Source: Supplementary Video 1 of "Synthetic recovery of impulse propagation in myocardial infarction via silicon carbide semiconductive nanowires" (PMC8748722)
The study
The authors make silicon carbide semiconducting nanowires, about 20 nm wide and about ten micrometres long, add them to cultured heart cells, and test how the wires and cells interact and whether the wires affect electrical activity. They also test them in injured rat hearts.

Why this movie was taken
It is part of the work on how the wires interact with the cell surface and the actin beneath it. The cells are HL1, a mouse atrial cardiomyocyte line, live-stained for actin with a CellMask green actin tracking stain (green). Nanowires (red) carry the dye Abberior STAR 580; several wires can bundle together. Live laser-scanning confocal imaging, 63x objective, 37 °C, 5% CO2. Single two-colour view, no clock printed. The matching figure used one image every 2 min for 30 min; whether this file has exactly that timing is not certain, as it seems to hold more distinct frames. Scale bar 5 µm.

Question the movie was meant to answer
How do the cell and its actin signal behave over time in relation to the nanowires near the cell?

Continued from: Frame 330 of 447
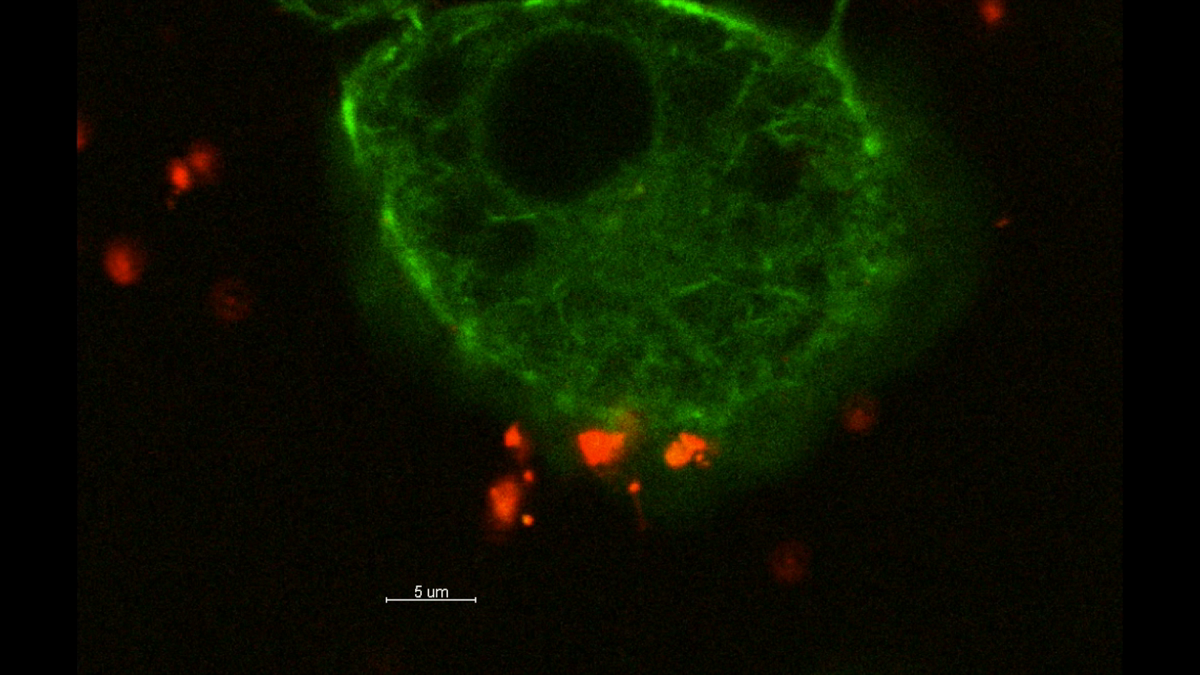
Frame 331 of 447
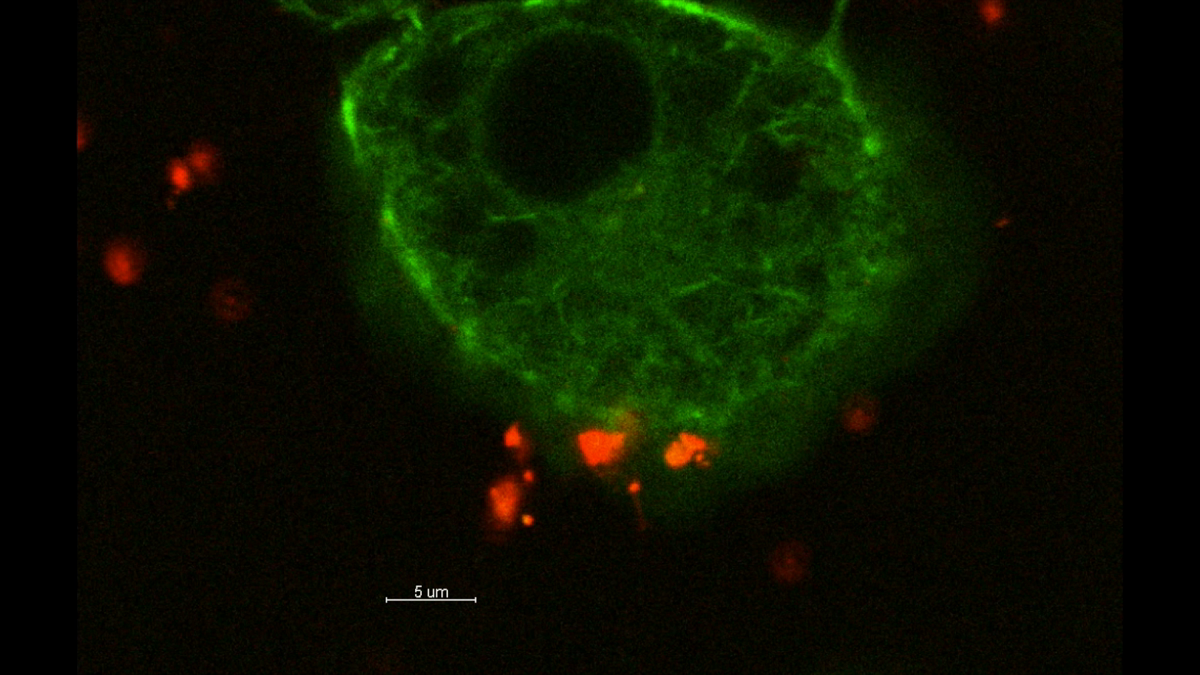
The cell and the wires show no change. The internal actin bundles, the cortical patches and every wire cluster match the previous frame, including small loose wires of the kind that come and go between images. This is almost certainly the same recorded image, still held, so it says nothing about how stable the actin bundles are or how firmly the wires are attached.

The held image does leave one thing to follow. A faint wire signal sits on the outer edge of the cortical actin band on the flank below the fork, close to a denser actin patch. It could be a few wires resting on the membrane or caught in the cortex, but similar patches occur along the band without wires, so the pairing may be chance. A local actin response would be more convincing if the wire signal and the patch moved together, or if actin closed around the wires, in the next new image.

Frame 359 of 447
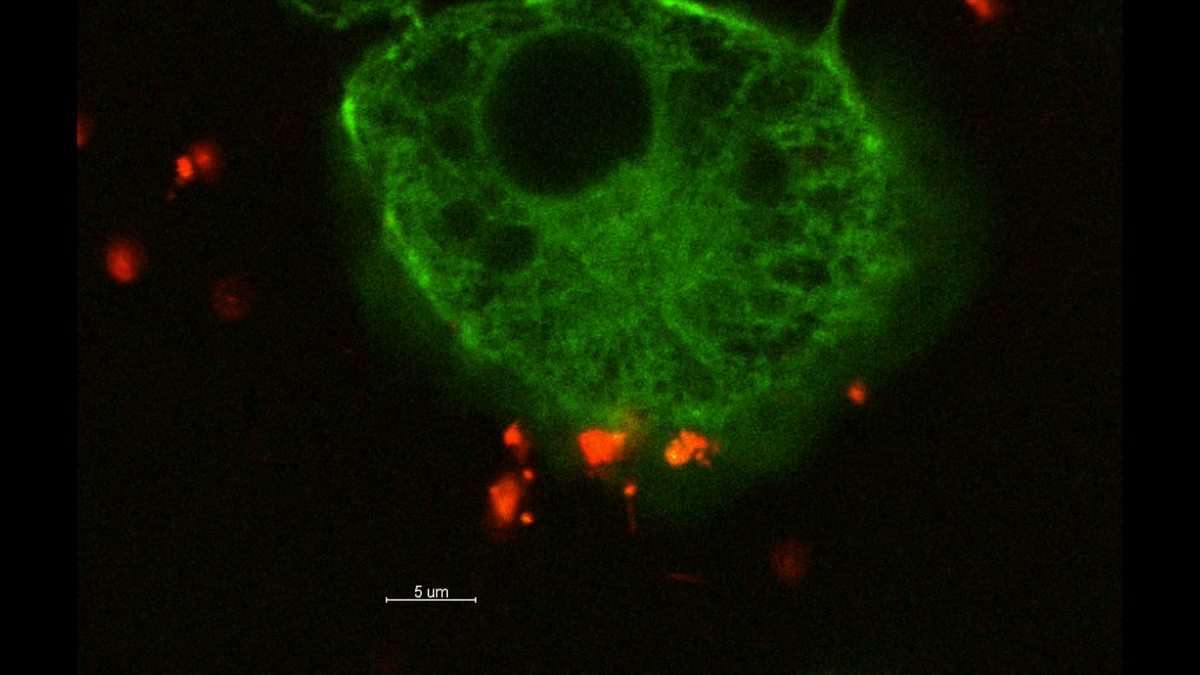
The cell loses most of its distinct internal actin bundles within one new image, and a brighter, diffuse mesh fills the cytoplasm around the stain-free pockets, probably vacuoles or organelles. Cytoplasmic stain rises by about 70%, so the cortical band stands out less on both flanks although it has not itself dimmed. The bundles may have broken down into finer filaments, or be masked by the rising stain, but dye spreading onto internal membranes or light-induced stress would look similar. The nuclear outline and the large and defocused wire clusters hold their size and focus, so a focus shift is an unlikely cause.

The mesh is not centred on the wires, and the patch behind the lobed cluster is more diffuse, so a local response gains no support. The faint wire signal on the flank below the fork stays put without actin closing around it, consistent with passive attachment. The rim cluster refocuses about a micrometre inward, within its earlier back-and-forth range. The two-channel dot by the nucleus is no longer visible, so I cannot tell whether it held wire material.

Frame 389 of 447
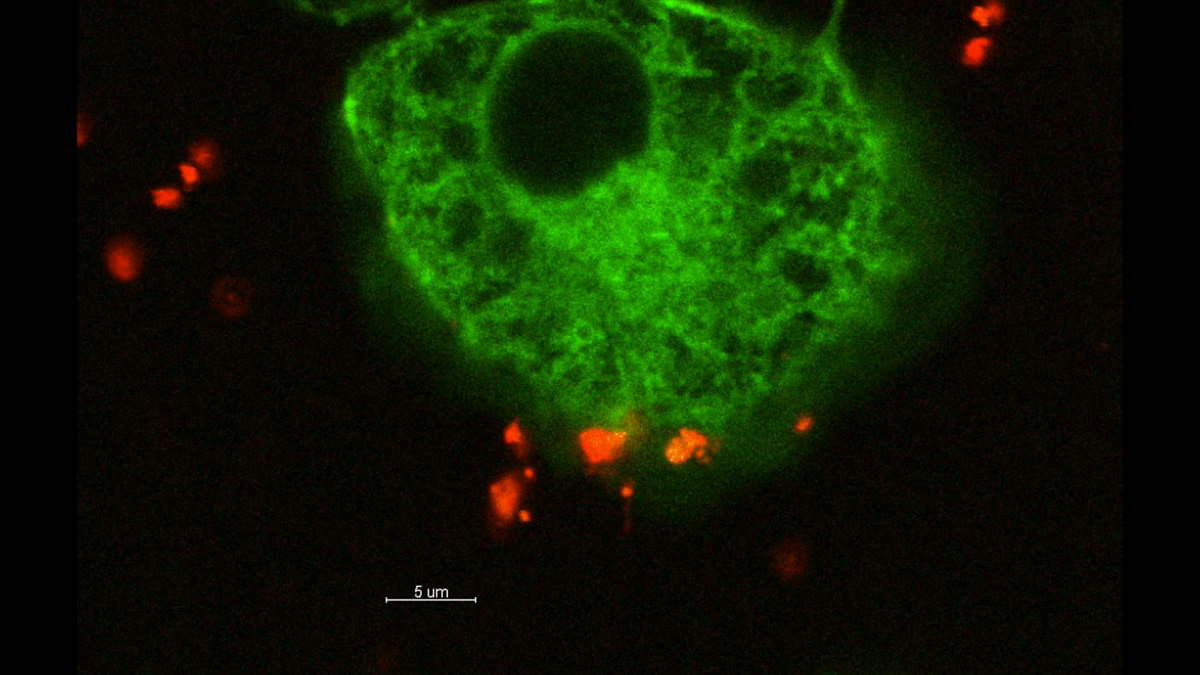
The cell fills with a brighter, coarser stained mesh that rims many of the dark pockets and is densest beside the notch in the nucleus, while the flank cortex stands out less. A small ring about a micrometre wide appears behind the large clusters, and a few short straight rods remain. Rings and mesh look more like stained vesicles and internal membranes than filament bundles, so I now favour dye redistribution over my earlier idea of bundles breaking into finer filaments. Actin assembling around organelles, or stress-induced vacuoles, could look similar. The cytoplasmic stain rises by about 60% while the nuclear profile and the distant wire clusters keep their size, so a shift through the section is unlikely to explain it.

The change is cell-wide, and actin still does not visibly enclose any wire cluster. The large clusters and the faint flank signal stay put. The rim cluster, if it is the same one, moves about three micrometres along the margin toward the lobed cluster, with no protrusion or matching actin build-up. Collection is possible, but drift or loose tethering still explains it.

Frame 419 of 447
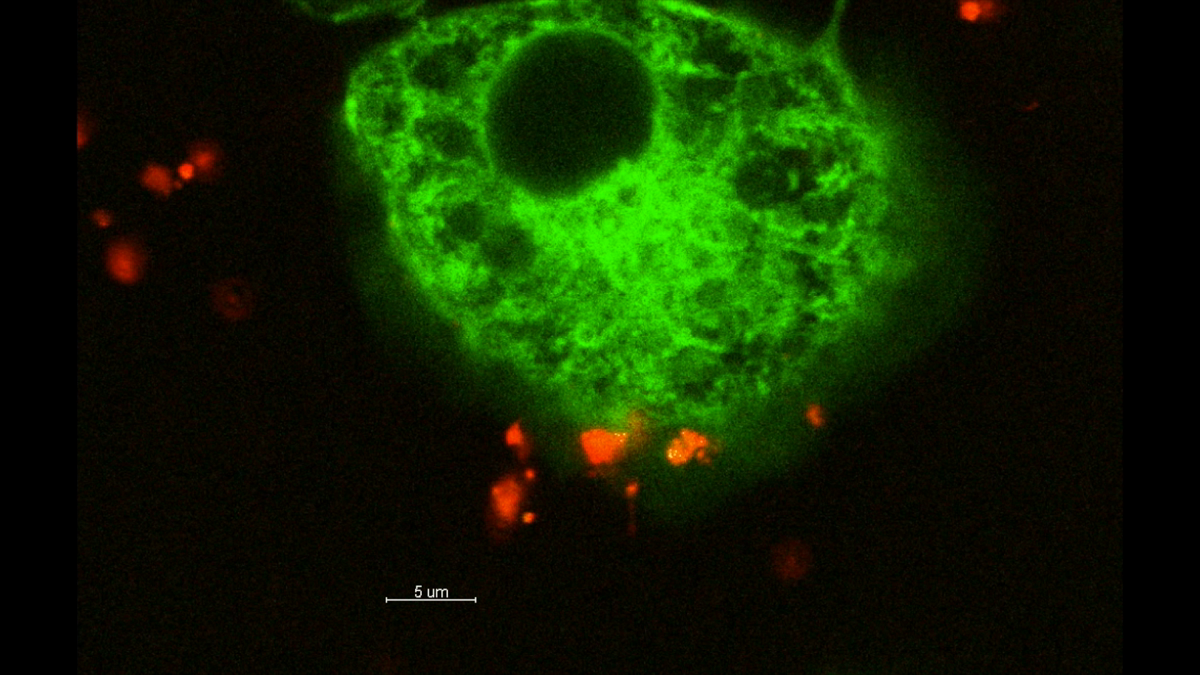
The cell keeps accumulating stain through its cytoplasm, by about a third, most strongly beside the nuclear notch, where the mesh is now almost continuous. The thin outer margin gains less than a tenth. Signal over the nucleus stays roughly a tenth of the cytoplasm's and rises in proportion, as out-of-focus light from the cytoplasm would. The nuclear profile holds its size, so a shift through the section explains the trend poorly. Dye building up on perinuclear membranes, such as ER or Golgi, seems more likely, although new actin assembly or damage-related staining remains possible.

The micrometre-wide ring behind the large clusters persists in place, so it outlasts one interval, as a vesicle or organelle could. On the flank facing away from the faint wire signal, a stain-free pocket has widened and now contains curled stained fragments, perhaps vacuoles merging.

The large clusters and the faint flank signal stay put, with no actin cup. The rim cluster moves back nearly a micrometre, away from the lobed cluster, weakening the idea of collection. Loose wires elsewhere rearrange without the cell.

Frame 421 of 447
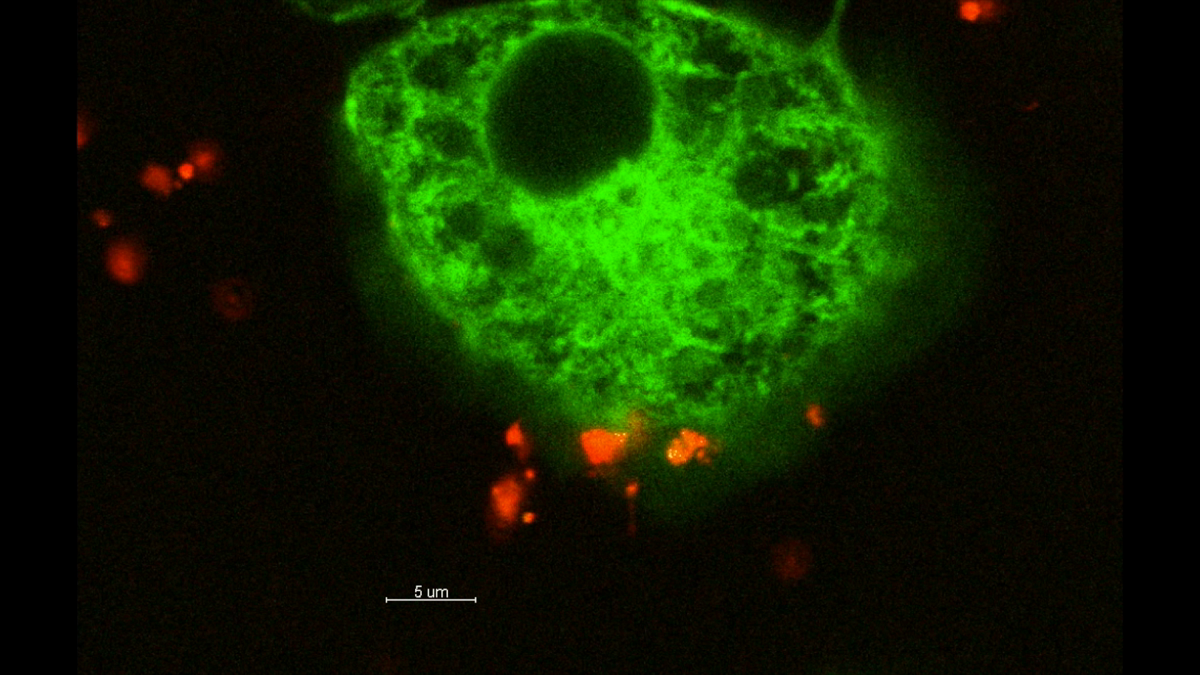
The cell and the wires show no change. The stained cytoplasmic mesh, the vacuole-like pockets and every wire cluster match the previous frame, including small loose wires of the kind that come and go between images. This is almost certainly the same recorded image, still held, so it says nothing about how stable the mesh is or how firmly the wires are attached.

In this held state, as at the start, the cell's faint outer margin reaches past the two largest clusters, so they lie within its outline, probably on, under or inside a thin part of the cell; one section cannot say which. Wires far from the cell carry only about a sixth as much actin-channel as wire signal, but the lobed cluster, with bright speckles, carries nearly half, which could suggest actin or stained membrane among its wires. However, its wire signal is close to saturation, stained cytoplasm lies close by, and a small wire spot just outside the margin has almost the same ratio, so adsorbed dye or bleed-through remains possible and engulfment is unproven.

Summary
An HL1 cell's actin cortex can bundle, contract and push the membrane, so it could in principle capture or pull wires. The file holds fifteen distinct images, each shown for about thirty frames. At two minutes apart, they span about 28 minutes.

By frame 62 (about 4 min), cortical spots on one flank have become a more continuous line. At frame 180 (12 min), a cleft opens between the cell and its neighbour, reaching about 1.5 µm by frame 240 (16 min), while the wire-facing cortex aligns and then breaks into patches. By frames 300–330, thin bundles appear inside the cell. Cytoplasmic stain then rises almost fourfold from frame 330 (22 min) to frame 419 (28 min), as a mesh around vacuole-like pockets that looks more like dye on internal membranes than actin bundles.

Until about frame 300 the focal plane creeps, because even distant wire clusters steadily shrink and brighten. This probably explains part of the clearer margin, the main band's shift outward by about a micrometre all round the cell, and the emerging bundles. Focus, wire clusters and nuclear profile are then steady, so the late stain rise is not a focus effect.

The large clusters stay within the thin margin from the first image. Their half-micrometre shift is shared by clusters away from the cell, so it is stage drift.

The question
Partly. The cell reorganises its cortex and interior while wires lie at its margin, but the movie does not show that actin acts on them. Actin behind the lobed cluster rose more than elsewhere up to about frame 240 (roughly 2.7-fold from frame 62, against about twofold), then lost most of that lead by frame 300. No cup, protrusion or clear engulfment appears.

The rim cluster ends about three micrometres from its start, nearer the large clusters, but its reversals fit tethering or drift as well as pulling. Wires also join a cluster far from the cell (frame 330), so aggregation needs no cell.

The caption's "actin-triggered MNB formation" is therefore not demonstrated here. In the companion myofibroblast movie, wires along a cell process carry about 0.6 to 1.0 times as much actin-channel as wire signal, against 0.15 for free wires. Here the lobed cluster reaches about 0.45, but near-saturated wire signal makes that unreliable. In CHO and HeLa cells, amine-coated silicon nanowires enter by membrane wrapping over hours, even at 4 °C (PMC5333412), so slow uptake could also be missed.

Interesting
1. *Late staining and pockets (frames 359–421).* Several stain-free pockets exist from the first images, so they do not arise with the late stain, though one widens. The cell may be taking dye onto internal membranes, perhaps under light or wire stress. The companion myofibroblast shows no such rise. The change is clear; its cause is uncertain. LifeAct, membrane and viability markers, with no-wire and low-light controls, would separate these.

2. *Loosening neighbour contact.* The cleft at the fork opens by frame 180, a thin strand across it is lost by frame 270, and the cell's corner rounds, while a strand on the opposite side persists. This suggests junction loosening or retraction. I am moderately sure, since focus was still creeping. Z-stacks with N-cadherin imaging, with and without myosin inhibition, would test it.

3. *Wire signal beside a pocket.* A wire spot inside the opposite actin band (frames 1–62) blurs while distant clusters sharpen, and stays faintly at the edge of a pocket already visible early on. It probably lies higher than those clusters, on top of the cell or inside it; entry into a vacuole is unproven and confidence is low. Z-stacks with an endosome marker and quenching of external wires would decide.

